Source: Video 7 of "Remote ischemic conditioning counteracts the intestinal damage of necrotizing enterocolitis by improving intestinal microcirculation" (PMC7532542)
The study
The authors induce NEC in mouse pups from postnatal day 5 (P5) to P9 with hyperosmolar formula by gavage, hypoxia and oral lipopolysaccharide. Some pups also receive RIC: four cycles of 5 min tourniquet occlusion of the left hind limb and 5 min reperfusion, repeated 48 h later. They test whether RIC affects the intestine and its blood supply.

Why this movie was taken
It is one of four matching recordings (breastfed control, NEC, NEC with Stage 1 RIC, NEC with Stage 2 RIC). This one is a RosaGFP NEC pup given Stage 1 RIC (started at P5), filmed alive under anaesthesia at P9. Two-photon laser scanning microscopy (910 nm excitation, 20x water objective) views the intestinal submucosa, including its arterioles. Single panel; green is taken to be GFP, but the paper does not specify which cells carry it in this line. 17 frames, 512 by 512 pixels; frame interval not stated. Scale bar 50 µm.

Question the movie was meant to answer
What are the width of the submucosal arterioles and the blood flow through them in an NEC pup given Stage 1 RIC?

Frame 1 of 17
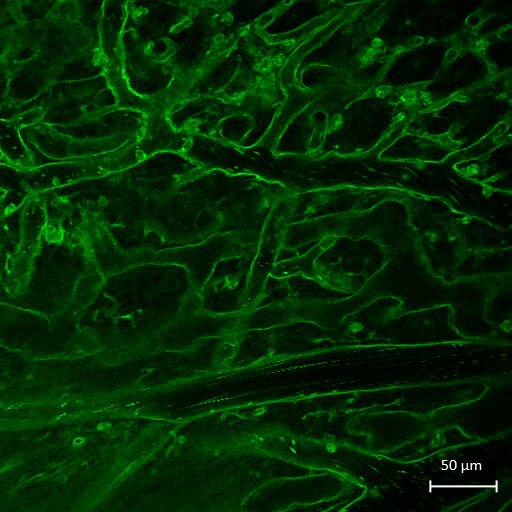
The submucosal vessels of the intestine supply the mucosa: arterioles set inflow through smooth-muscle tone, capillaries exchange oxygen and nutrients, and venules drain the blood and are the main site where leukocytes adhere. In NEC, inflammation and hypoxia are thought to constrict this supply, leaving the mucosa ischemic. The recording probes whether arterioles in a pup conditioned by hind-limb occlusion early in disease stay wide and keep blood moving.

Here the network is open and perfused. GFP outlines vessel walls, probably endothelium with some mural cells, while plasma and most blood cells leave the lumens dark. The long, smooth-walled lower vessel, about 30–35 µm across, is probably an arteriole, though shape alone cannot exclude a vein. Fine dashed streaks run along its axis, as expected from labelled blood cells or platelets travelling during the scan. The upper vessel, about 25 µm wide, receives or gives off many branches and carries shorter streaks; its irregular form suggests a venule. Rounded cells sit against its wall near the branch point and in the surrounding tissue, possibly leukocytes or macrophages. One frame shows neither flow direction nor speed, and any RIC effect requires the matching NEC recording.

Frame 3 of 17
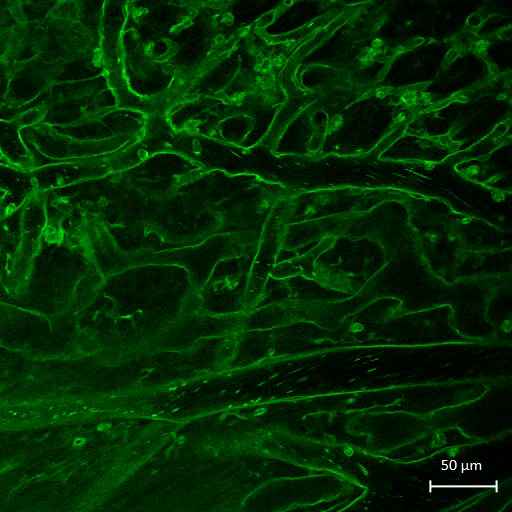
Leukocytes are probably rolling along the venular walls, where selectins briefly tether them against flow. One rounded cell in the vessel below the long smooth one advances about 6–7 µm per frame, hugging the wall. Another, past the main branch point of the branched vessel, creeps about 6–7 µm over the interval, while its neighbour moves only about 2 µm and may be more firmly held. The cells by this branch point are therefore not all stationary. Slow wall-hugging travel away from the tributaries strengthens the venule reading.

Blood keeps moving in both large vessels. In the smooth vessel, long dashed trails give way to shorter, steeper streaks, and labelled cells advance less than half as far per scan line, so flow was slower at the moment of scanning. The branched vessel changes little, apart from a few longer streaks. Cardiac pulsation or breathing could explain this and would reach an arteriole more strongly than a venule. The smooth vessel keeps its width, about 31–32 µm, so there is no sign of constriction here.

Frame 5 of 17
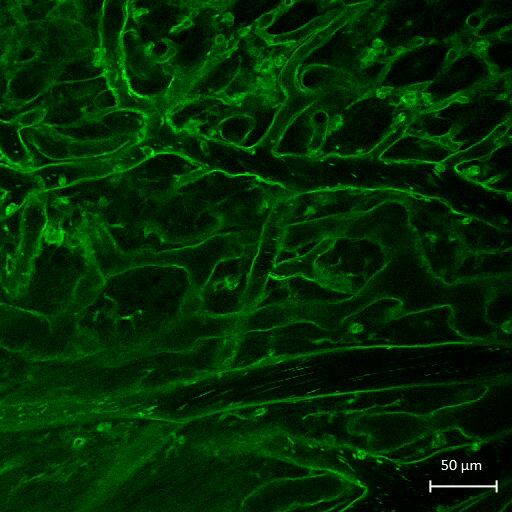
Leukocytes keep rolling in the same direction along the walls, and their stop-and-go pace fits brief selectin bonds forming and breaking under flow. In the vessel below the smooth one, one cell advances only about 2–3 µm, then about 7 µm in the next frame, while another ahead of it covers about 17 µm in all. In the branched vessel, wall cells move about 4–9 µm from the main branch point down the trunk. Even the slow one on the lower wall now creeps about 4 µm, so it is strongly tethered rather than arrested. If frames follow without long pauses, the wall cells travel only about a hundredth as fast as blood in the trunk, as expected of tethered cells. Since rolling follows flow, this supports branches draining into the trunk, as in a venule.

The smooth vessel's blood speeds up and then slows: short streaks become widely spaced dashed trains, then tighter ones. The trunk keeps a much steadier pace. This recurring variation fits pulsatile inflow and favours an arteriole, although breathing could also contribute. Its width holds near 31–32 µm, so the change needs no shift in tone. Rounded cells just outside it stay still and may be resident macrophages.

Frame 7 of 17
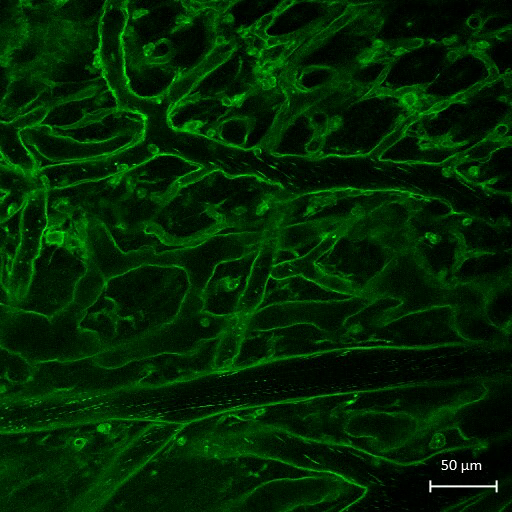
The probable arteriole eases and then surges: its streaks first stay short, then become widely spaced dashes along the lumen, with labelled cells advancing roughly four times as far per scan line. Its lower side branch also carries dashes in this fast phase, so it is perfused. The walls stay about 31–33 µm apart, with no sign of constriction, so pulsatile inflow or breathing fits better than altered tone.

The venule keeps collecting blood at a steadier pace while leukocytes roll more slowly along its wall. Between these two frames, a labelled cell leaves a curved trace about 30 µm long from the upper tributaries into the trunk. A trace that long fits a cell moving with the scan toward the trunk, and strengthens the drainage reading. The leukocyte on the lower wall of the main branch point creeps about 4 µm in all, while another far downstream advances about 3–4 µm per frame, slow enough for selectin-tethered rolling.

The tissue then shifts in depth, probably from breathing or peristalsis, so newly sharp walls are not newly opened vessels and the leukocytes in the lowest vessel can no longer be followed. Broad, irregular channels between the two large vessels show almost no streaks, so some may be lymphatics rather than poorly perfused blood vessels.

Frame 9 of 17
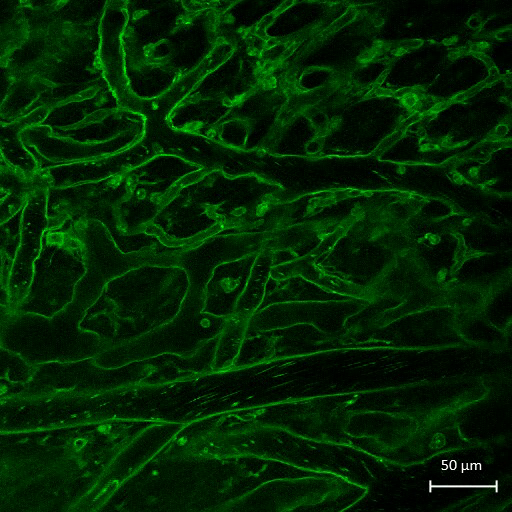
Blood in the probable arteriole is still moving, but its speed keeps falling. Widely spaced dashes merge into long trails nearly parallel to its wall, then break into shorter, steeper streaks, as expected when slower cells are scanned line by line. The lumen holds near 33 µm, so the change probably comes from pulsatile inflow or breathing rather than muscle contraction. Rolling leukocytes have already shown which way the venular vessels flow, and the tilt of the streaks there then means the scan runs top to bottom. The opposite tilt in the arteriole therefore means that its blood runs against both venular vessels and toward its lower side branch. An elongated trace about 25 µm long, probably a cell travelling with the scan, appears in that branch, consistent with flow away from the parent vessel.

In the venule, a leukocyte at the fork between the upper tributaries shifts about 3 µm, then about 2 µm, while the one on the opposite wall creeps only about 1 µm per frame, consistent with strong tethering. The narrow oblique vessel between the large ones carries streaks, whereas the broad channels around it stay nearly cell-free, supporting the lymphatic reading. Newly sharp walls and cells there probably reflect another small depth shift.

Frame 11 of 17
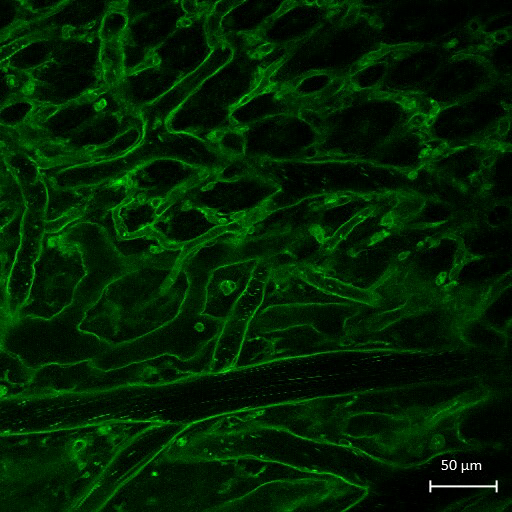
The arteriole keeps delivering blood without changing calibre, and its flow picks up again. Short, steep streaks give way to long dashed trains mixed with shorter streaks, then to fine, well-spaced dashes along most of the lumen, which mark the same fast cells on successive scan lines. The lumen stays near 32–34 µm, again favouring pulsatile inflow or breathing over altered muscle tone. Cells also keep passing through the side branch and the narrow oblique vessel.

In the venule, the leukocyte at the fork disappears while the focal plane is nearly steady, so it probably detached into the flow. A rounded cell about 9 µm across appears inside the left tributary for one frame, possibly another leukocyte passing. The tissue then shifts in depth, so the trunk's apparent narrowing and the newly visible capillary loop are not vascular remodelling.

A rounded cell in a broad channel stays still, then shifts about 6 µm while nearby walls move only about 1–1.5 µm. The jump coincides with the depth shift, so squeezing of the tissue may have pushed a loosely held cell; slow lymph transport or crawling is also possible.

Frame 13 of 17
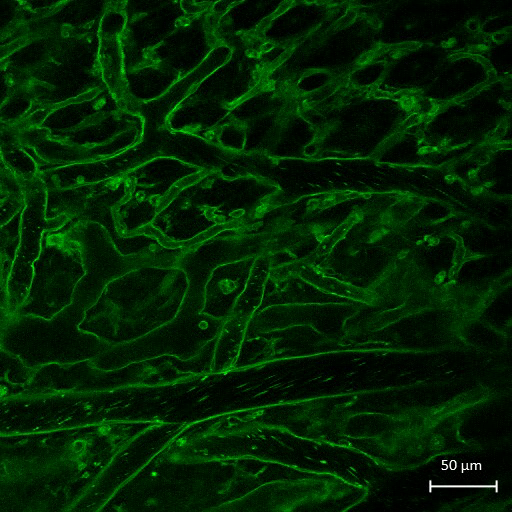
The probable arteriole still carries blood, but its cells move more slowly by the end of the interval. Their fine dashed trains merge into long trails, then break into short, steeper streaks across the lumen. Because the walls stay about 32–34 µm apart, another slow phase from pulsatile inflow or breathing fits better than muscle contraction. The streaks still imply flow toward the lower side branch, which leaves at a forward angle, as expected of a dividing arteriole.

The venular trunk is again about 25 µm wide, with streaks along most of its length, confirming that its apparent narrowing was a depth effect. In its left tributary, one rounded cell creeps about 1–2 µm per frame toward the trunk and is probably strongly tethered or crawling, while a second appears about 20 µm downstream, perhaps a newly arrived leukocyte.

The rounded cell in the broad channel moves about 3 µm back toward where it had been before the depth shift, then stops. This to-and-fro movement, larger than that of the walls, fits a loosely held cell displaced by tissue squeezing better than steady lymph transport.

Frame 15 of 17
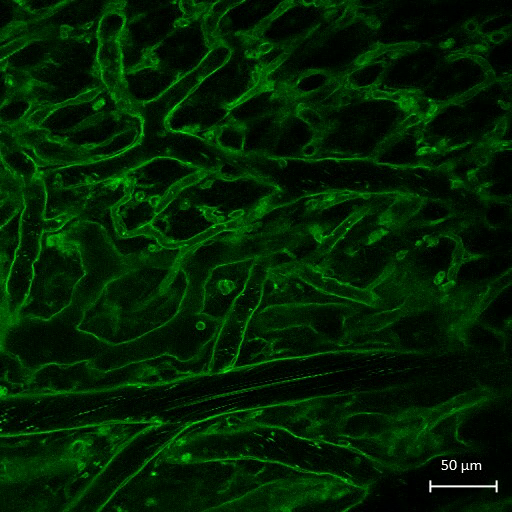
The probable arteriole speeds up again and then eases, still without changing calibre. Its short, steep streaks give way to fine, well-spaced dashed trains along the lumen, then to long, nearly continuous trails mixed with dashes. The walls remain about 32–34 µm apart, so another cycle of pulsatile inflow or breathing fits better than a change in muscle tone. By now fast phases have come about every third frame, as a regular rhythm sampled by a slower scan would appear. Cells in the lower side branch become conspicuous as the parent vessel speeds up, then are scarcely visible; this does not establish that branch flow stopped.

In the vessel below the arteriole, a rounded cell at the near end advances about 6 µm, then 3 µm, consistent with another rolling leukocyte, although refocusing also sharpens it. In the left venular tributary, the newer rounded cell rolls about 2–4 µm per frame toward the trunk, pulling ahead of the slow one behind it. The venular trunk still carries streaks, now shorter and sparser.

The rounded cell in the broad channel shifts about 2 µm, a little more than nearby walls, so it may still drift or crawl, but this does not establish lymph flow. The small vessel segment that sharpens beside that channel is probably entering focus, not sprouting.

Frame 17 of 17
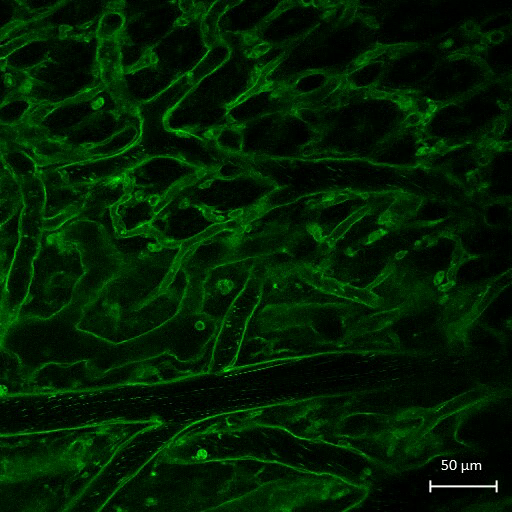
The probable arteriole slows, then speeds up again, so the recording ends with blood still moving. Its long trails break into short, steep streaks, then return as fine, well-spaced dashed trains. The walls stay about 33 µm apart near the oblique vessel, again favouring pulsatile inflow or breathing over muscle contraction. As the parent vessel speeds up, many short streaks fill the lower side branch, so it remains perfused and shares the pulse.

In the vessel below, the rounded leukocyte-like cell now stays in focus and advances about 5–7 µm per frame near the wall, strengthening the rolling interpretation. In the left tributary, the slow cell creeps another 5 µm toward the trunk. In the right venular tributary, a similar cell appears on the wall, possibly one seen about 20 µm farther upstream a frame earlier. The cell in the broad channel stays put, so lymph flow remains unproven.

Overall, this Stage 1 RIC pup shows an open, perfused and pulsatile arteriole without sustained constriction. Crediting RIC requires group comparison, and speed requires the scan timing.

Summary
The submucosal network carries blood in through arterioles and drains it through venules, where leukocytes adhere. The frame interval is unknown, so times are frame numbers. From frame 1 to 17, the probable arteriole kept carrying blood without visible constriction. Its cell traces alternated between well-spaced dashed trains (fast flow; frames 1, 4, 7, 11, 14 and 17) and short, steep streaks (slow flow; frames 3, 6, 9, 13 and 16). Distance travelled per scan line varied about five-fold, with a fast phase about every third frame. The branched venule stayed nearly steady. With calibre steady, a regular pulse or breathing rhythm, sampled by a slower scan, explains this better than muscle contraction. The lower side branch carried cells by frame 7, most visibly when the parent vessel was fast.

Rounded cells, probably leukocytes, rolled away from the tributaries in the branched venule and in the same direction in the vessel below the arteriole. Their direction fixes the scan as top to bottom, so the opposite streak tilt shows the arteriole flowing against both. Some cells moved 3–7 µm per frame; others crept only 1–2 µm, strongly tethered rather than fully arrested. One at the venular fork vanished after frame 9, probably detaching. Depth shifts at frames 7 and 11 changed which walls were sharp, so newly visible vessels are not growth.

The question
The movie answers this partly. The probable arteriole is about 31–34 µm wide upstream of its side branch, best measured in frames 9–17; slightly lower values earlier probably reflect a blurred wall. Beyond the branch it is about 25–28 µm, and the branch about 18–21 µm, as expected where a vessel divides. Blood flows toward the branch in every frame and varies in speed; frames 13, 14 and 17 show the contrast best.

Speed in µm/s cannot be given without scan timing. Arterial identity rests on straight walls, dividing flow and pulsatility. In the untreated NEC recording, a similar pulsing vessel is about 23–30 µm wide and its cells advance about 1–6 image pixels per scan line, against about 1–10 here. That agrees with better calibre and flow after Stage 1 RIC, but one field per animal, possibly different vessel orders and unknown scan rates cannot prove it.

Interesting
1. Probable leukocytes roll in both draining vessels (frames 1–8 and 13–17). This could reflect NEC inflammation, but surgical manipulation alone can make leukocytes roll through P-selectin (mouse cremaster, PMC4396399), and similar rounded cells appear in the breastfed recording. I am fairly confident of rolling, but not of cell type. Ly6G labelling, P-selectin blockade and rolling counts across the four groups would test it.

2. Broad, joined, irregular channels between the large vessels lack flow streaks while neighbouring vessels carry them (frames 9 and 13). They may be lymphatics. One rounded cell there jumped about 6 µm with the frame 11 depth shift and moved about 3 µm back in frame 12, more than the walls did. Tissue squeezing of a loosely held cell fits this better than steady lymph flow. Confidence is moderate for lymphatics, low for lymph motion. LYVE-1 or Prox1 labelling plus an intravenous dextran could separate lymphatics from poorly perfused blood vessels.

3. The arteriole pulses while the venule beside it hardly does, so the pulse is probably damped across the capillary bed. The opposite flow directions make countercurrent exchange possible but speculative. Confidence is high for the speed variation, moderate for a periodic driver, low for whether it is heart or breathing. Fast line scans with ECG and respiration recording, plus smooth-muscle actin labelling, would test this.

